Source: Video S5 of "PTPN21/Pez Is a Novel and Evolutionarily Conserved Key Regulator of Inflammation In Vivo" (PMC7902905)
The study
The authors wound the epithelium of living Drosophila embryos with a laser and film macrophages, to test what the phosphatase Pez does in these cells and how it relates to the damage receptor Draper and the kinase Src42A. Pez has a FERM domain and a phosphatase (PTP) domain.

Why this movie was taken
To follow the location of Pez inside macrophages in a living, wounded embryo. Stage 15 embryo; macrophages express Pez tagged with sfGFP (single channel, shown in grey; brighter means more tagged Pez). No mutation is stated for this movie. Single panel, spinning disc confocal, filmed in the immediate aftermath of laser wounding. The asterisk in the first frame marks the wound centre; the open arrowheads are the authors' annotations. One image every 10 s; the printed clock (read as min:s) runs from 00:00 to 15:00. Whether 00:00 is the exact moment of wounding is not stated. Scale bar 20 µm.

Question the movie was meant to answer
Where is Pez-sfGFP within macrophages near a wound, and does its distribution change over time, and if so how?

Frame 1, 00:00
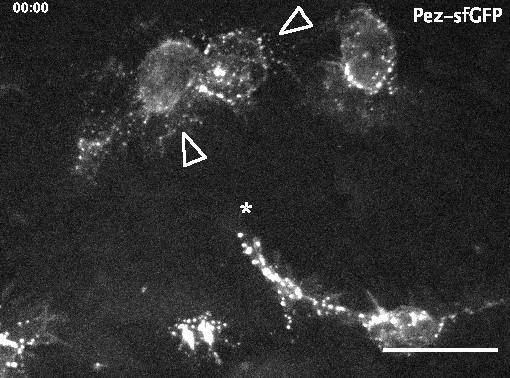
Macrophages (hemocytes) patrol beneath the embryonic epithelium, crawling on broad lamellae and clearing debris. From other work, wounding generates hydrogen peroxide, which activates Src42A; Src42A phosphorylates the receptor Draper, helping macrophages migrate to the damage. Pez could act on such phosphotyrosine signalling through its PTP domain, while its FERM domain could hold it near membrane or cortex. The movie asks where tagged Pez sits as cells meet the wound, although it reports location, not phosphatase activity.

At this first time point the wound centre holds no macrophage body, but several cells lie within about 20-30 µm. Pez is already unevenly distributed: a diffuse cytoplasmic pool coexists with discrete puncta. In two rounded cell bodies the puncta line the margin, in one forming a dense arc on the wound-facing side, and fainter puncta scatter into the thin lamellae beyond. A neighbouring cell body is mostly diffuse, so cells differ. Another macrophage extends a long, puncta-studded process that ends about 5 µm from the wound centre, suggesting it is already oriented toward damage, though it may have been there before wounding. The puncta could be cortical clusters or vesicles; one frame cannot separate these, nor show whether the wound-facing bias is a response.

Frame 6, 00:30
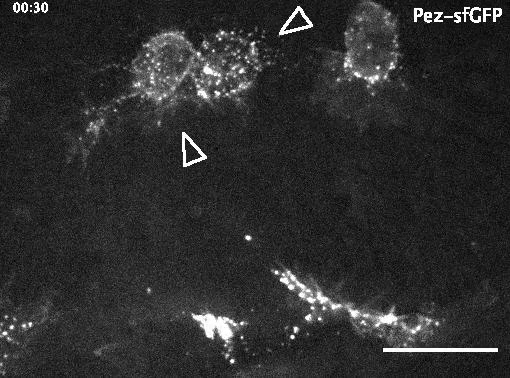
The macrophage whose process reached toward the wound is withdrawing it. Its tip moves from about 5 to about 12 µm from the wound centre in 30 s, speeding up as it goes, while its opposite, thinner process also fades. One Pez punctum stays almost where the tip had been, perhaps on a retraction fibre too thin to see or in shed membrane. The rest stay packed along the shortening arm, so Pez travels with the cell. This weakens my earlier suggestion that the arm was already orienting to damage. Early contraction, tissue recoil or release of tension is likelier; in other work, hemocyte lamellae cut by laser recoil toward the cell body [PMC4398973].

On the other side of the wound, the abutting pair loses nearly all the scattered puncta from its wound-facing lamella, and about half from its long process, whose remaining cluster shifts roughly 3 µm toward the body. The cell body that was mostly diffuse gains puncta and a clearer rim. Pez clusters are therefore at least partly carried inward as the lamella retracts, although some could form from the diffuse pool, and a focal shift could contribute. The third cell keeps its wound-facing arc as its total signal dims.

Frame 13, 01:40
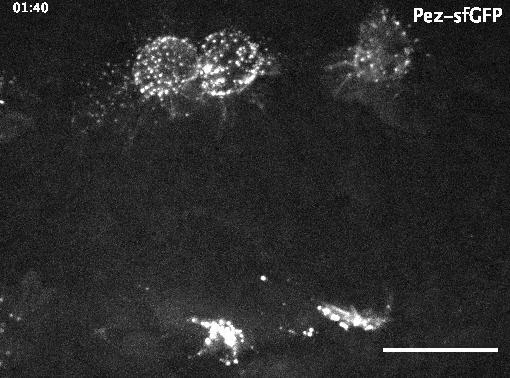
The macrophages near the wound are pulling in, and tagged Pez is becoming more punctate in the abutting pair. The elongated cell draws in from both ends, shortening from roughly 30 to 13 µm. Its wound-side tip retreats about another 10 µm, mostly before 01:20, then holds. Retreat at both ends suggests contraction besides tissue recoil, but the cell's total Pez signal also falls by almost half and its outer body fades, so part of it may be leaving the focal plane. The isolated Pez punctum, which I had treated as left behind, follows by about 7 µm and stops with the tip, so it is probably tethered by an unseen retraction fibre.

Across the wound, the once mostly diffuse cell body fills with bright puncta, and thin wound-facing fibres emerge. Its long process breaks up into scattered spots that nearly all move toward the body, at about 3 µm/min against less than 1 µm/min for the body itself, so part of the body's clusters probably come from the periphery. Diffuse Pez in the body does not drop, which argues against simple condensation from that pool, though rounding or focus could bring more surface into view. Its neighbour gains a wound-facing arc of Pez. The third macrophage loses its arc late and grows thin spikes, so wound-facing enrichment is not stable.

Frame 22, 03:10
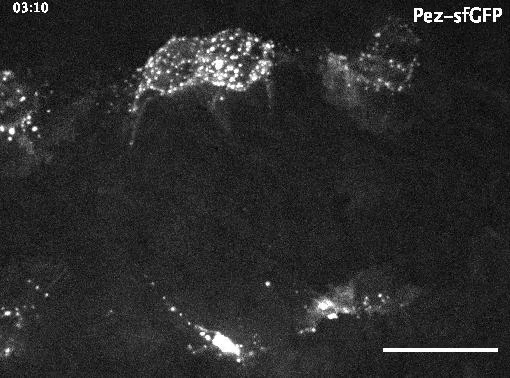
The macrophages are switching from contraction to spreading. From about 02:10 the elongated cell pushes a thin lamella from its wound-facing flank, and its span regrows from roughly 12 to 20 µm. The third macrophage's spikes give way to a broad lamella, and another macrophage advances into the scene beside the pair, behind a lamella of its own. Branched-actin protrusion probably drives this spreading, but actin is not labelled.

In the pair's outer lamella, Pez puncta flow inward: most travel toward the cell body at about 2.3 µm/min, while the body's own puncta drift at only about 0.5 µm/min the same way. This is close to the 3.2 ± 1.8 µm/min actin retrograde flow measured in freely moving hemocytes [PMC4398973], so clusters may ride the actin network inward, though motor-driven vesicles would look similar. New lamellae carry mostly faint, diffuse Pez and puncta concentrate in cell bodies, so protruding edges are not strongly enriched in Pez clusters here.

The pair stays densely punctate; one rounded body is drawn out into a wound-facing process about 10 µm long, with Pez along it. A macrophage beside the elongated cell extends a beaded process, but more around the wound than into it. Spreading alone does not yet establish chemotaxis, and no cell body has reached the wound centre.

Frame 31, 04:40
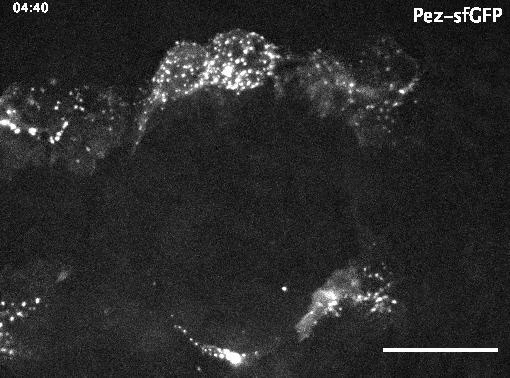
Macrophages around the wound keep spreading, and in the cell flanking the abutting pair on the side of the pair's long process, Pez sorts along the spreading axis. Its broad lamella advances roughly 5 µm, mostly sideways along the wound margin, carrying diffuse Pez. Bright clusters behind it gather along the wound-facing border of the cell body, forming an almost continuous row by 04:40. Pez is therefore concentrated where body meets lamella, not at the leading edge; thin, actin-rich lamella may exclude larger vesicles, or the FERM domain may anchor clusters at the body cortex. A few puncta appear within this lamella from about 04:20, whether moved forward or newly assembled. The macrophage on the pair's other side similarly scatters puncta into its extending lamella.

Remodelling is still mixed: the pair remains densely punctate while its finer fibres fade, the beaded process shortens by several micrometres, and the elongated cell draws in its outer end while widening a diffuse lobe around the wound. No cell body has entered the wound centre.

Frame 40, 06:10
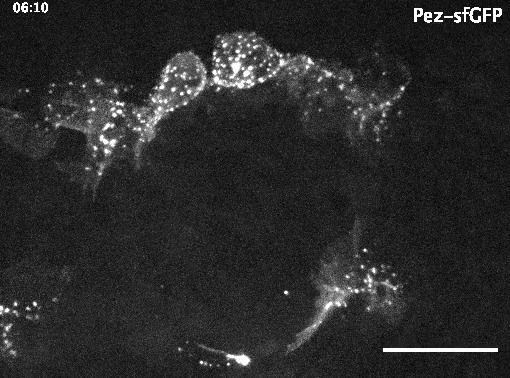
The macrophage flanking the pair polarizes and travels: it shifts its mass toward the pair's long process while the broad lamella narrows into a pointed, wound-facing process reaching about 5 µm further. Behind it, a gap opens from about 05:00, and its trailing side draws in mainly after 05:40, leaving only a thin bridge to a faint, diffuse lobe, either its own tail or another cell.

The almost continuous Pez row breaks up. Its forward clusters move about 8 µm along the wound margin with the cell, and several enter the base of the new process, so a stable cortical anchor or strict exclusion from protrusions now seems less likely. Mobile vesicles or clusters carried by the cell fit better.

The pair separates by 06:10; one member keeps distinct puncta in its body, with diffuse Pez in its lengthening process. The elongated cell also stretches to roughly 26 µm along the wound margin, its arms mostly diffuse, puncta kept on its outer side. The wound centre remains empty.

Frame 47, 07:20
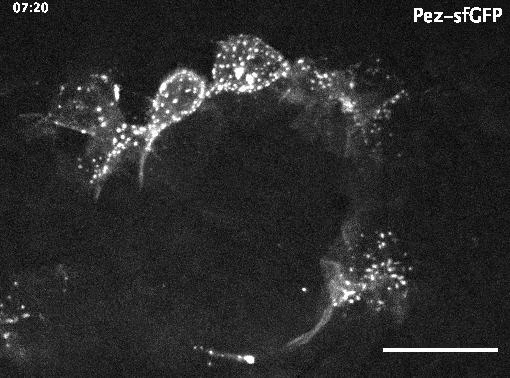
The trailing pair member is moving its body up behind its protrusion. The body shifts about 3 µm toward the wound margin, while its leading process advances about 3-4 µm, splaying briefly near 06:40 before narrowing to a single fibre. Diffuse Pez fills that fibre, but clusters stop mainly at its neck. Meanwhile puncta and a continuous Pez signal outline the body's rim, especially at the rear after 06:40. My doubt about cortical anchoring was too general: a cortical pool now looks plausible in this cell, although rounding or a mid-cell focal plane would also sharpen the rim.

The pair regains a thin, punctate bridge, so its separation was brief or incomplete. In the flanking macrophage, puncta line up along the wound-facing process and converge with the pair member's neck, while its faint trailing lobe thins to fibres.

The elongated cell pulls back slightly from the wound; its puncta disperse through the outer lobe as its lower arm thins. The isolated punctum follows about 3 µm, supporting a tether. The wound centre remains empty.

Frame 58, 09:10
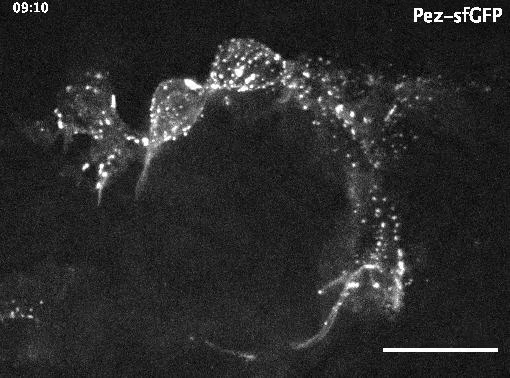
The trailing pair member regroups its Pez. The smooth rim I took as a possible cortical pool breaks up by about 08:20, puncta fill the body, and a spot at the rear, beside the bridge to its neighbour, grows between 08:30 and 08:50 into a patch about 3 µm long that is still there at 09:10. Rim Pez may be coalescing there, at the trailing edge or cell contact; a folded membrane or fused vesicles are alternatives. Its wound-facing process ends about 2 µm further on and stays diffuse, so large Pez clusters still do not mark the tip.

On the opposite margin, the elongated and third macrophages extend diffuse lobes toward each other that meet by about 08:30. Puncta follow, almost bridging the gap by 09:10, although a boundary between the cells is unresolved. In the elongated cell, Pez lines the outer edge and thin fibres; one now visibly ends at the isolated punctum, strongly supporting the tether. The wound centre stays empty.

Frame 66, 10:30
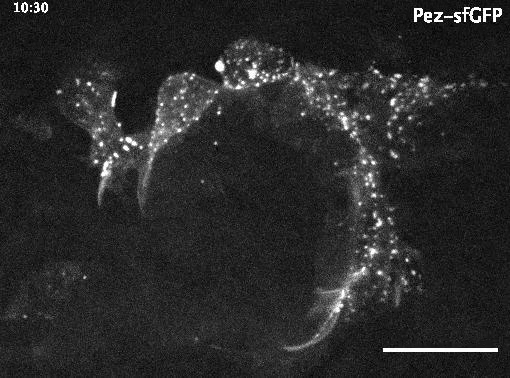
Macrophages are extending along and into the wound margin while Pez clusters clear from their thin processes. The trailing pair member stretches into a teardrop and its diffuse process lengthens by about 2-3 µm, with puncta stopping at its neck. In the flanking macrophage and on the elongated cell's lower arm, formerly beaded processes become smoother as puncta collect near their bases. Cluster withdrawal or dispersal, or exclusion from narrow actin-rich processes, could explain this.

The trailing cell's rear patch shrinks by 09:20 and is gone by 09:40. A compact spot about 2 µm wide appears between 10:00 and 10:20 on its neighbour, facing the contact; rapid Pez accumulation, membrane folding or entry into focus are all possible. The flanking macrophage's rod-like rim patch persists, so cluster stability varies.

Across the wound, puncta now form a continuous trail through the elongated and third macrophages' meeting lobes. Puncta on its wound-facing side move away from the wound into the trail, all 12 that could be followed, at about 3 µm/min. This repeats the inward flow seen earlier in the pair's lamella, so the trail is probably fed from the wound-facing lamella behind its edge. From 10:20, isolated puncta dot the wound side of the pair, perhaps on unseen fibres or debris. No cell body enters the centre.

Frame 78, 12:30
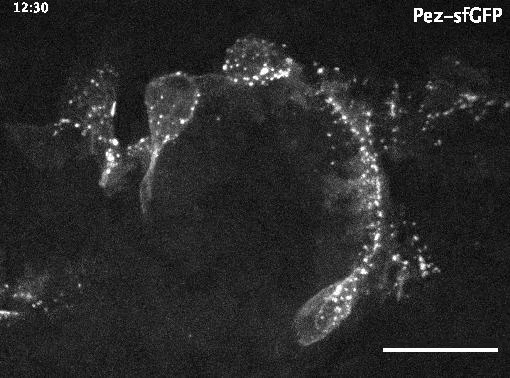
The elongated macrophage moves much of its mass into its lower arm. From 10:50 the slender arm swells into an oval, body-like lobe about 6 µm wide, while its fine tip withdraws 2-3 µm. Pez puncta stream in as it widens and diffuse Pez outlines its rim, so cluster exclusion probably depended on how narrow the arm was. Behind it, the scattered trail condenses into a nearly single-file row about 30 µm along the wound margin. Puncta on its wound-facing side keep moving into it, away from the wound, at about 2 µm/min, against 0.6 µm/min for puncta already in the row. Inward flow that slows at the body-lamella border would gather clusters into such a row. A faint fan of diffuse Pez spreads wound-ward from this row, clearest after 12:10, so the lamella extends while its clusters travel the other way.

The trailing pair member rounds and pulls away, stretching the contact bridge into a thread. Its process gains about 4 µm by 11:10, then gives that back after 11:50. Its neighbour's compact spot fades by 11:30, and puncta later line that cell's wound-facing border. The flanking macrophage's process shortens about 3 µm and regains puncta; its rim patch persists. The centre remains empty, although a punctate cell appears on the far side.

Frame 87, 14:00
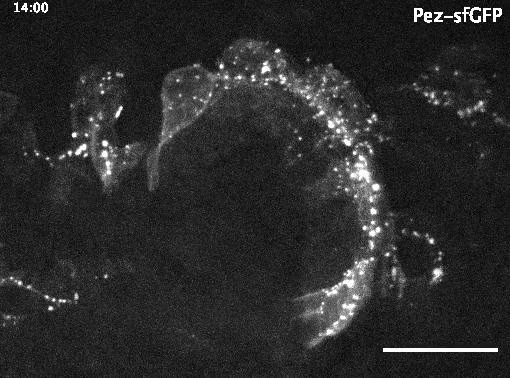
The elongated macrophage's lower lobe is remodelling rather than advancing. From about 13:00 its smooth front splits into stiff, wound-facing spikes, and the membrane between them draws back until they fork the lobe by 14:00. Actin-bundled ribs or retraction fibres could do this. Pez puncta now line the lobe's edges and enter the spike bases, while the tips stay mostly diffuse.

The single-file Pez row proves transient: its clusters gather into a bright mass at the base of the wound-ward fan by 13:20-13:30, and lower down it has fewer, brighter puncta by 14:00. Vesicle fusion, cluster merging or simple overlap could explain this. A few puncta appear within the fan without a shared direction, so the earlier inward flow is no longer clear there. A second faint lamella spreads wound-ward from beneath the leading pair member and the third macrophage after about 13:30, so protrusion toward the wound is widening along the margin.

The trailing pair member did not keep pulling away: its body moves about 3 µm back against its neighbour, and its process withdraws about 4 µm. Its link to the flanking macrophage breaks. That macrophage, the far-side cell and the elongated cell's outer margin all carry Pez in beaded strands. The wound centre remains empty.

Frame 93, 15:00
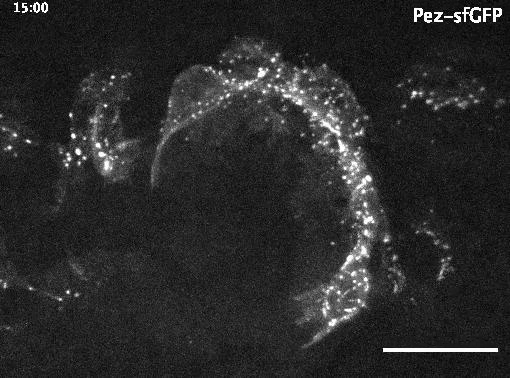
The macrophages end the movie lining the wound margin, with Pez clusters realigning along their wound-facing borders. In the trailing pair member, puncta gather from about 14:20 into a row more than 10 µm long, running from its cell contact to its neck. Its process thins without advancing and stays diffuse. Where the elongated and third macrophages meet, short linear Pez streaks appear intermittently and are most continuous at 15:00. Clusters may be aligning at a cortex, contact or fold, or along a cytoskeletal track.

As the wound-ward fan weakens, the bright mass at its base spreads out, favouring overlapping or loosely gathered clusters over lasting fusion, while the second lamella keeps brightening under the leading pair member. Scattered puncta ahead of the arc move both ways. The elongated cell's lower lobe rounds up, with puncta outlining it, while its spikes stay mostly diffuse. The flanking macrophage's rod-like patch shrinks from 14:20 and is gone by 14:40, so it too was transient.

Over 15 min, Pez remains both diffuse and punctate. Its clusters repeatedly flow in from lamellae and collect at body-lamella boundaries rather than protrusion tips. Without an unwounded comparison, wound dependence remains unproven; no cell body has reached the centre.

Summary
Macrophages approach wounds by remodelling actin-rich protrusions and moving their bodies behind them; from other work, damage signalling through Src42A and Draper helps guide this [PMC4503800]. Here they first pull in. From 00:00 to about 01:40 the elongated cell withdraws its wound-side process and shortens from roughly 40 to 13 µm, though its Pez signal more than halves, so part may leave the focal plane. The abutting pair loses scattered Pez puncta from its lamellae and becomes densely punctate by 01:40-03:10, while other cells re-spread. From 04:40 to 07:20 bodies shift along the margin, and clusters travel with them. Two macrophages' lobes meet by about 08:30, forming a punctate trail that becomes nearly single-file by 12:30, gathers into a mass near 13:20, then spreads out. By 15:00 macrophages line part of the wound margin and no cell body has reached the centre. This need not mean failed recruitment: in the authors' control wound movie, macrophages still ring the margin around a largely empty centre at 60 min. Pez reports position here; neither its phosphatase activity nor Src42A or Draper signalling is visible.

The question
Largely answered for location, not for cause. Pez-sfGFP occupies a diffuse pool and discrete, mobile puncta in bodies and lamellae, and the puncta repeatedly move inward. At 00:00 puncta extend into peripheral lamellae, including where the arrowheads point; these thin out within about 30 s as body puncta become prominent. Puncta in the pair's outer lamella (00:40-03:10) and on the wound side of the meeting lobes (09:20-12:30) then travel toward the body or the row of clusters at about 2-3 µm/min. Clusters collect at body-lamella boundaries and process bases (04:40, 10:30) and along wound-facing borders (15:00), while fine protrusions stay mostly diffuse. The flow is not universal: the flanking cell's clusters advance with it, and puncta in the last two minutes move both ways. The movie cannot identify the compartment, exclude focal changes, or show that wounding causes the redistribution, because it has no clearly pre-wound period or unwounded control.

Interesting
1. Lamellar puncta flow inward at a rate close to hemocyte actin retrograde flow, 3.2 ± 1.8 µm/min [PMC4398973]. Clusters may be coupled to flowing actin, or be vesicles moved by motors. I am confident of the direction in these two places, but not of the carrier. Test: co-image actin and microtubules, then perturb each, with an unwounded control.

2. One pair member's Pez goes from mostly diffuse (00:00, about a fifth of its signal in spots) to densely punctate (03:10, about half), is intermediate at 10:30, and is mostly diffuse again by 15:00 apart from its border row. This could be reversible assembly or vesicle recruitment. I am moderately sure of the change, but not its cause, since focus may contribute. Test: volumetric imaging with membrane and endosome markers.

3. Clusters stop at the necks of thin processes, then enter the elongated cell's lower arm as it widens (10:30-12:30). Narrow or actin-dense processes may exclude them. I am fairly sure of the pattern in later frames, though early processes were beaded, so width cannot be the only factor.

4. Clusters form an almost continuous arc along neighbouring macrophages' wound-facing borders at 15:00. In the authors' movie of Draper-eGFP after wounding, puncta line up similarly, so the arc may not be specific to Pez. I am confident of the alignment, but not of any coordination between cells. Test: label both proteins together, and compare FERM-deleted and PTP-inactive Pez.

